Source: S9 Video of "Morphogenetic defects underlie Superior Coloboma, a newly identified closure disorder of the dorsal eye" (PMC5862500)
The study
The authors examine the shape of the dorsal eye in embryos, mainly zebrafish, and its relation to early eye blood vessels, in connection with patients who have gaps in tissues of the superior eye.

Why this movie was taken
It follows the eye and its vessels together in one live, anaesthetised Tg(kdrl:mCherry;rx3:GFP) zebrafish embryo, with no mutation or drug treatment mentioned. GFP (cyan) marks the eye (optic cup) and lens; mCherry (magenta) marks blood vessels. It is a single panel of surface projections: computer-drawn surfaces made from confocal z-stacks (slices 2–3 µm apart, about 60 µm in total), so small separate pieces may be rendering or background signal. Embryos were mounted on their side; the caption does not state the orientation, but dorsal is probably up. Filming starts at 24 hours post fertilization; the printed clock runs from 0 to 70 min in the usable frames. The frame interval is not stated. Scale bar 50 µm.

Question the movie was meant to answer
Where are the blood vessels relative to the eye and lens, and does their position or shape change during this period?

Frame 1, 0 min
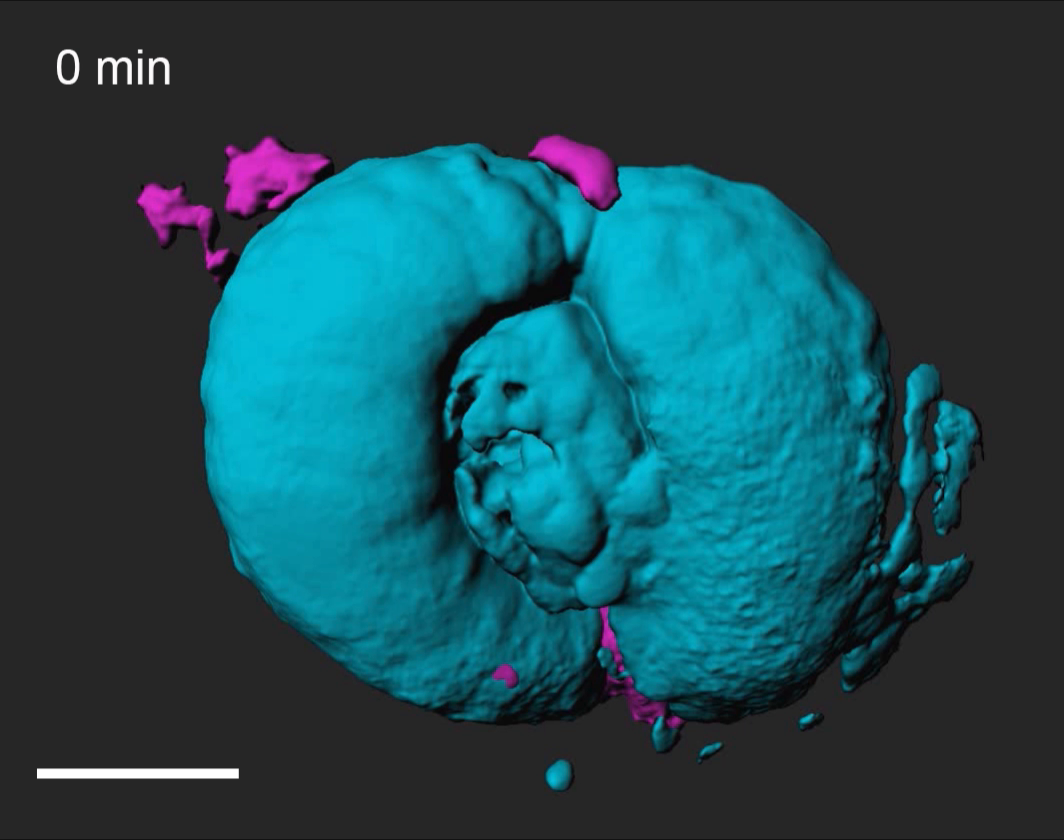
The optic cup at 24 hours post fertilization is a bilayer folding around the lens, with prospective neural retina lining the cup and pigmented epithelium spreading over its back. The rx3:GFP surface shows two thick retinal lobes curving around the central lens, whose pitted face probably reflects uneven reporter signal rather than its real contour.

The lobes meet at two clefts. The ventral one is the choroid fissure, which in zebrafish normally admits the hyaloid vessel and periocular mesenchyme before its margins fuse. The dorsal one is a groove in the opposite rim, at the stage when a transient superior ocular sulcus has been described. Such a groove could guide a vessel onto the eye, and its persistence could leave a superior gap.

Endothelial cells expressing kdrl:mCherry already occupy both sites. A short, blunt segment sits at the outer mouth of the dorsal groove, not reaching the lens, and is probably the early dorsal radial vessel. A thin strand lies in the ventral fissure up to the lens margin, consistent with hyaloid precursors. Other endothelial pieces lie outside the dorsal rim on one side, possibly parts of a periocular network whose connections are not rendered. The movie tests whether the dorsal vessel extends along its groove and whether the groove changes with it.

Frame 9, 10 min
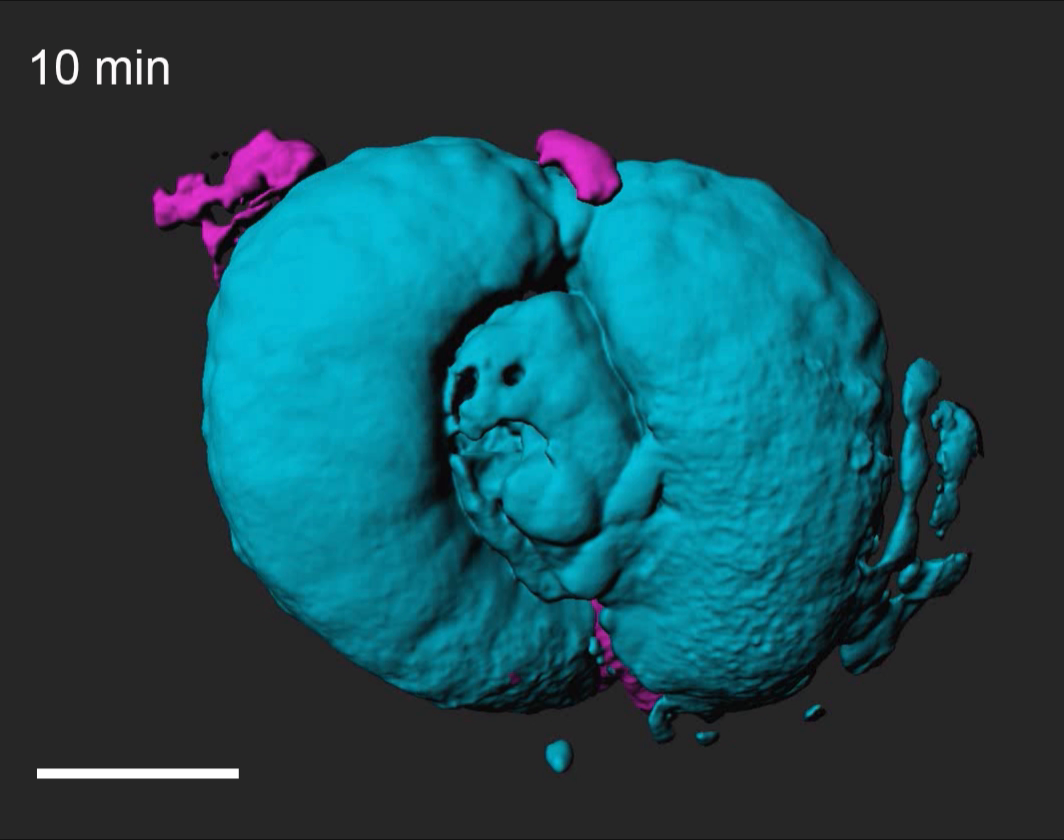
The endothelial cells beside the dorsal rim are the most active part of the scene. The two pieces that lay apart now form one branched, perforated sheet against the outer edge of the retinal lobe. Endothelial cells elsewhere link up by extending protrusions, adhering and forming junctions, and ten minutes is enough for protrusions to make contact. That may have happened here, but the combined area of the pieces has not grown, so thin bridges already present could equally have crossed the surface-rendering threshold.

The vessel segment in the dorsal groove keeps its length of about 18 µm and its blunt inner end, so its cells have not yet advanced toward the lens. The groove stays open beneath it with no measurable narrowing. The ventral strand still fills the choroid fissure up to the lens margin. The eye, lens and both vessels shift in the same direction, which is drift rather than migration, but the shift is uneven: about 1.5 µm at the dorsal rim and up to about 4 µm at the ventral rim. The embryo is probably tilting slightly or the ventral GFP surface is receding. The small endothelial spot on the ventral lobe has nearly vanished, which fits weak or background signal better than a vessel.

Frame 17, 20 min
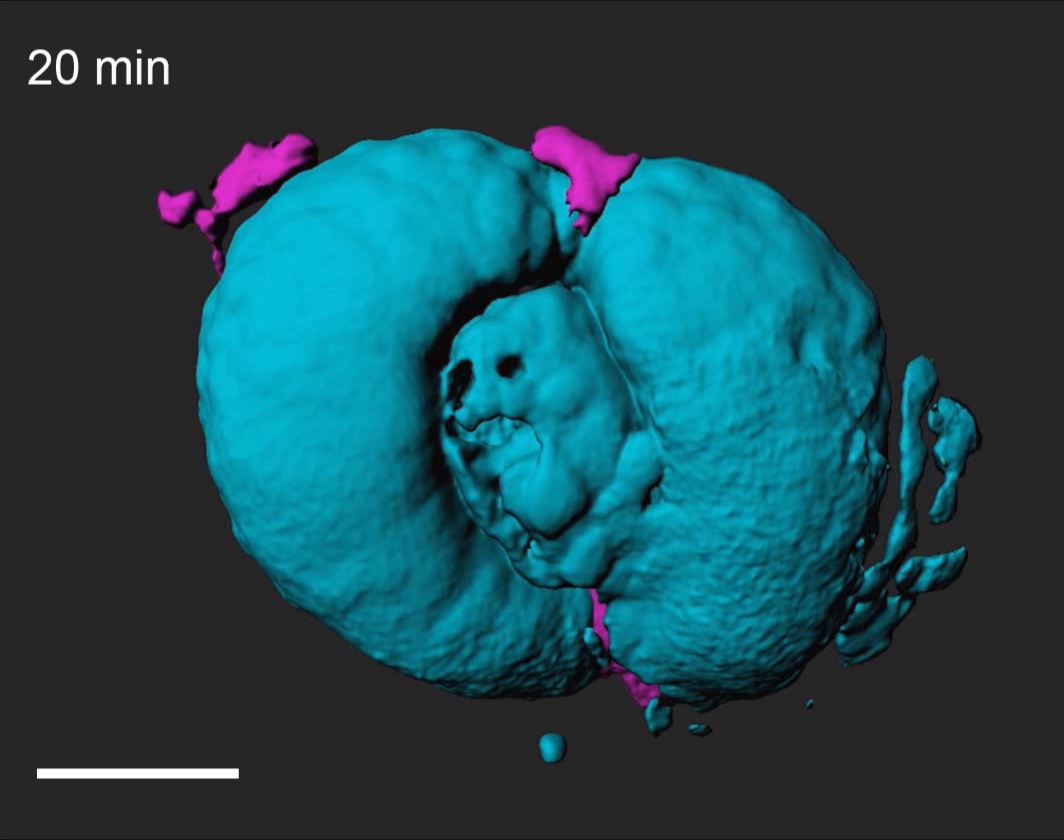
The endothelial cells in the dorsal groove have started to extend inward. The blunt segment now tapers to a ragged, notched tip about 8–10 µm nearer the lens, and a second short arm reaches onto the shoulder of the neighbouring retinal lobe. At this speed, the advance is probably leading-edge protrusion, as in sprouting tip cells elsewhere, rather than whole cell bodies migrating. Single filopodia are too fine for this rendering to resolve. The tip follows the groove floor and stops short of the lens, which fits the groove acting as a path. The groove was open beforehand and has not visibly changed, so the vessel is not obviously carving it.

Beside the dorsal rim, the endothelial sheet has lost most of its thin strands and over a quarter of its rendered area, and its outer piece is separate again. The contact seen at 10 min was therefore either transient or threshold flicker, not stable network building. The ventral strand still occupies the choroid fissure, essentially unchanged.

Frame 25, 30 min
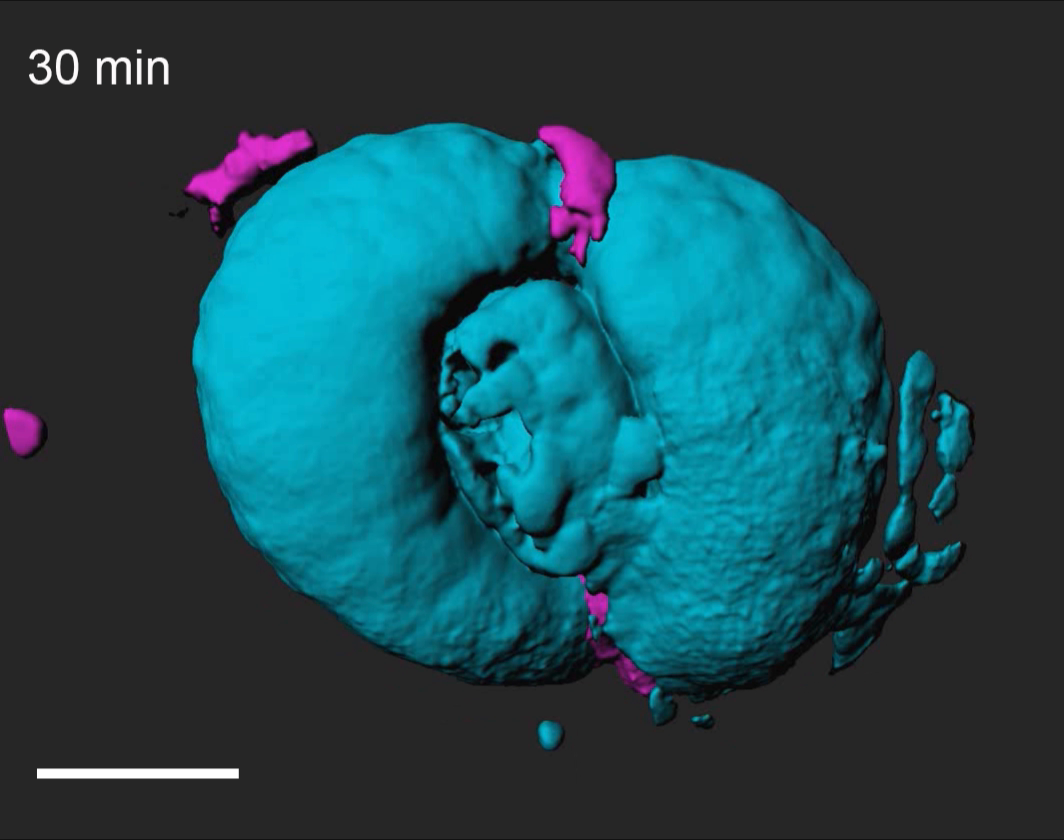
The endothelial cells in the dorsal groove keep advancing toward the lens, as their leading end lies another 7–8 µm inward and almost reaches the lens margin in this view. A second interval of inward movement at a similar pace makes threshold flicker an unlikely explanation. The front now splits into a narrow central prong and a blunt side branch toward the retinal lobe nearer the periocular sheet, while the arm on the other lobe's shoulder has gone. Extending some processes and withdrawing others is typical of sprouting endothelium, so these cells are probably probing the groove walls and keeping the inward path. The segment also looks slimmer and longer, suggesting that cells are elongating along the groove, though proliferation cannot be excluded. The groove remains open without clear widening or narrowing where it is still visible.

The ventral strand changes for the first time: close to the lens, its visible width rises from about 2–3 µm to 5–6 µm. The endothelial cells may be filling more of the choroid fissure, or its margins may be parting or tilting to expose more of them. Beside the dorsal rim, the main endothelial sheet persists, but its outer piece has disappeared and its thin strand has shortened, again arguing against stable linking there. A separate mCherry-positive piece has appeared well outside the eye, cut off by the edge of the recorded field.

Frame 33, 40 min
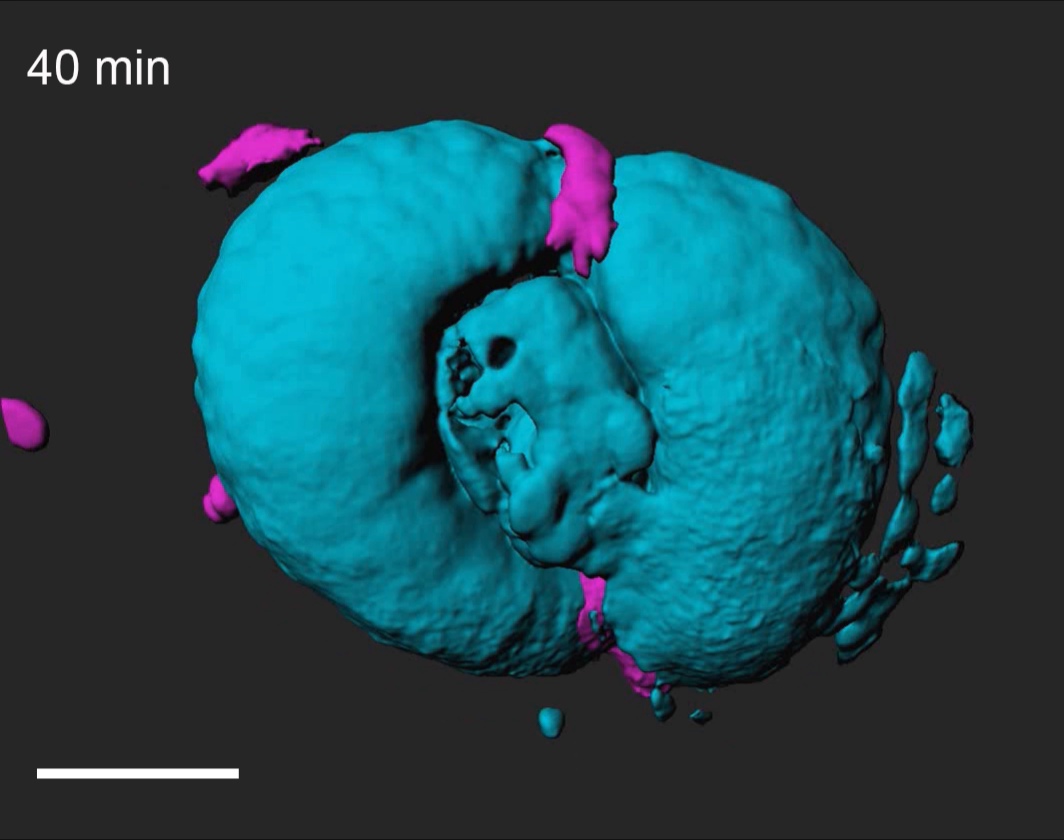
The dorsal endothelial front is consolidating more than advancing. The tip gains only about 3–4 µm relative to the eye, roughly half the earlier pace, and now meets the lens margin in this view, though the projection cannot show whether they touch. Behind it, the gap between the central prong and side branch has filled in, giving a broad front with short teeth. Probably cytoplasm or following cells are moving into the space that the protrusions explored, as happens behind sprouting tips elsewhere; a rise in mCherry signal above threshold could look similar. The vessel now spans nearly the whole length of the groove. Its inner half is about 15 µm across, whereas the inner groove measured only about 8 µm before the vessel entered it. Either the groove has widened beneath the vessel or the cells overlie its shoulders, and the surfaces do not show which.

The periocular sheet beside the dorsal rim has lost its thin strand and become compact. A small endothelial piece has appeared farther around the same lobe's outer edge, perhaps a cell emerging from behind the eye, but one appearance cannot exclude threshold signal. In the choroid fissure, the ventral strand keeps the greater width it gained near the lens and looks more continuous, without clear extension.

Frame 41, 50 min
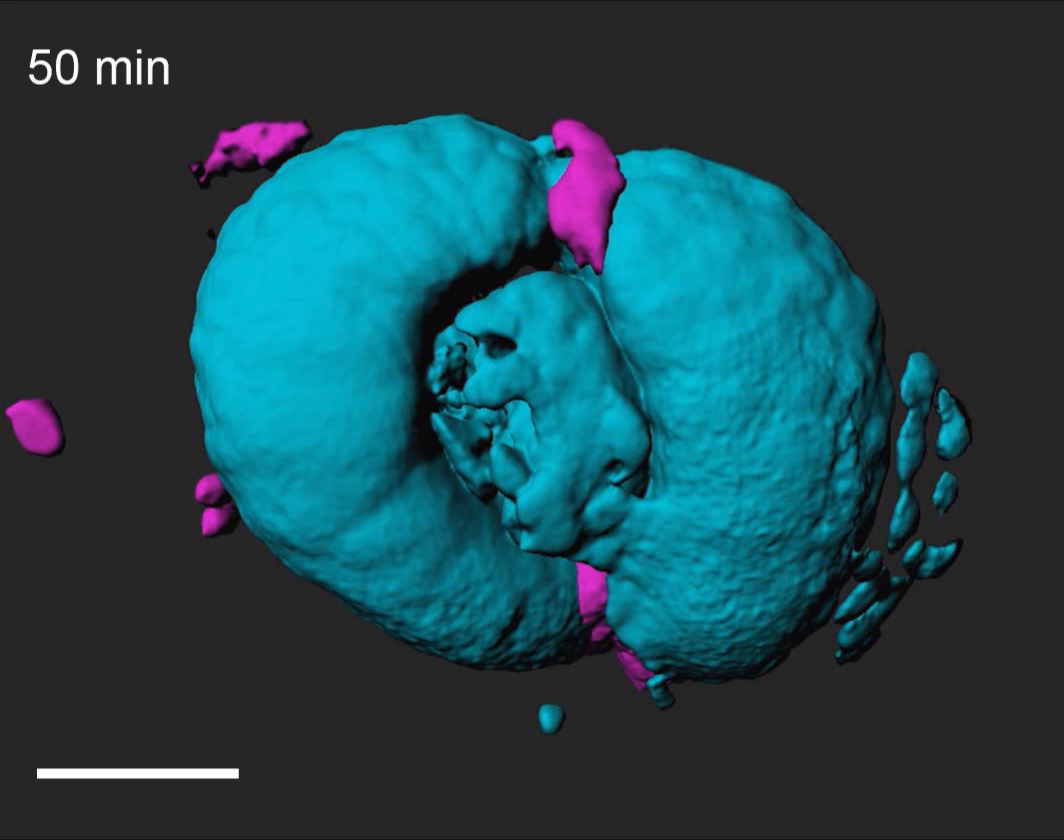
The dorsal vessel has stopped lengthening and is reshaping within its groove. Relative to the eye, its tip moves inward by less than 1 µm, so the slowdown seen at 40 min has become a near stall at the lens margin. The short teeth largely merge into one pointed tip, displaced about 4 µm toward the retinal lobe away from the periocular sheet. The endothelial cells have probably withdrawn side protrusions and kept one leading process. Behind it, the vessel bulges by about 3 µm in mid-groove while its outer part keeps its width, which could mean that cell bodies or cytoplasm are accumulating there, although the rendered surface cannot separate cells from signal changes. The vessel hides most of the groove, so its width cannot be judged.

Beside the dorsal rim, the periocular sheet is pitted and thinner, probably from signal near threshold. The small piece farther around that lobe persists, now as two lobes, making a real endothelial cell more likely. The detached piece at the edge of the field advances its near side about 4 µm toward the eye, possibly a migrating cell. The ventral strand is now about 7 µm wide near the lens and fills the visible inner part of the choroid fissure.

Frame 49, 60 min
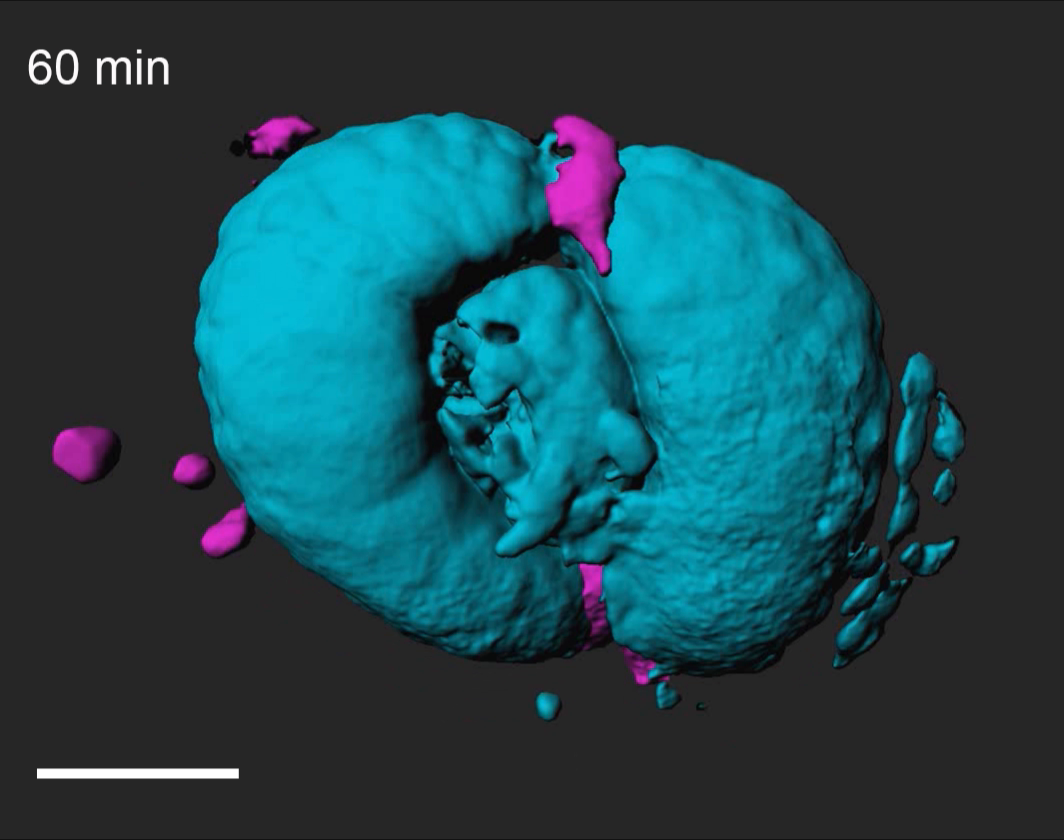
The dorsal vessel is still refining its leading end rather than growing appreciably. Its tip has drawn out into a slender process against the retinal lobe away from the periocular sheet, gaining only about 1–2 µm inward after allowing for drift. That continues the slowdown at the lens margin, and the endothelial cells are probably keeping one process along the groove wall. The groove stays open at its lens end, but the vessel covers too much of it to measure.

The faster change is outside the eye. The detached endothelial piece moves roughly 13 µm toward the retinal lobe, which strengthens the case for a migrating cell, though at over 1 µm/min, extending protrusions or changing signal could contribute. The nearby two-lobed piece is replaced by one elongated piece at the rim and a rounded one farther out, so it may have separated; a newly detected cell is equally possible. These cells could be gathering for periocular vessels, but no connection is visible.

The dorsal-rim sheet has shrunk by just over half, and the ventral strand is narrower near the lens and shows a gap near its outer end. Threshold loss could explain each of these.

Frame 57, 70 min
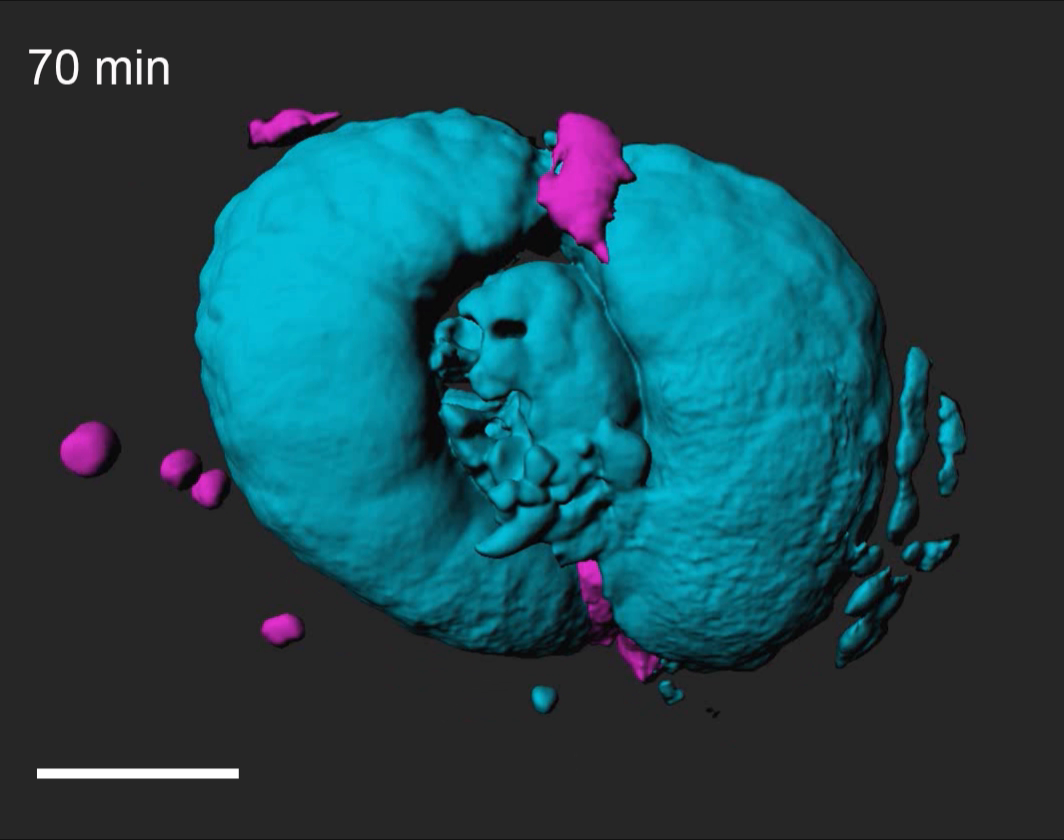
The dorsal vessel has stopped advancing, and its surface broadens sideways instead. After allowing for drift, the tip sits about 2 µm farther from the lens and its slender process is shorter. The body is up to about 19 µm across in mid-groove, with small projections reaching both retinal lobes. The endothelial cells are probably retracting the leading process and spreading between or over the lobes, although a 2 µm change is close to rendering variation and the surfaces do not report adhesion. The groove remains open. Over 70 min the vessel has lengthened along an existing path, but it now hides most of that path, so whether the groove widened with it is unresolved.

Outside the eye, the elongated piece at the rim is gone, and a rounded one lies roughly 11 µm dorsally beside its neighbour. The same cell may have moved and rounded up, but its identity is uncertain. The piece that had moved fast toward the eye has nearly stopped, and another appears near the ventral rim. None clearly continues toward the eye, weakening my suggestion that these cells are gathering there.

The dorsal-rim sheet now points a thin process toward the groove without reaching it. The ventral strand's gap has narrowed, so it was probably threshold loss.

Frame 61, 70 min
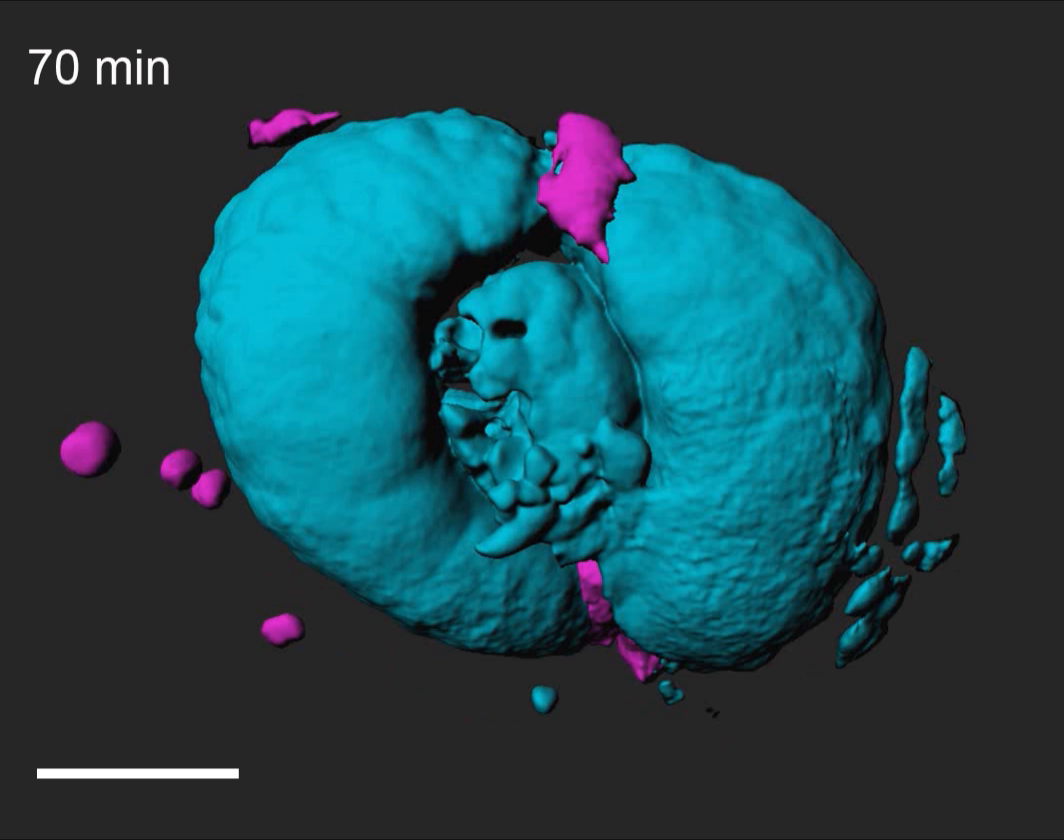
No biological time passes here: the clock stays at 70 min and the eye, lens and every endothelial piece are identical, so this is the same time point held. It therefore cannot show whether the dorsal vessel has stabilised, and the stall still rests on the small tip movements between 40 and 70 min.

The state at the end is that kdrl:mCherry-expressing endothelial cells fill most of the dorsal groove, with their pointed tip near the lens margin against one retinal lobe, while the ventral strand lies in the choroid fissure. In other zebrafish embryos, the dorsal vessel reaches the edge of the lens and then extends toward the nose (PMC5405983), joining the cranial division of the internal carotid artery at about 31–33 hours (PMC4406013). A pause or turn at the lens margin would fit that course, but this recording ends well before such a connection, and it does not show whether the groove later closes.

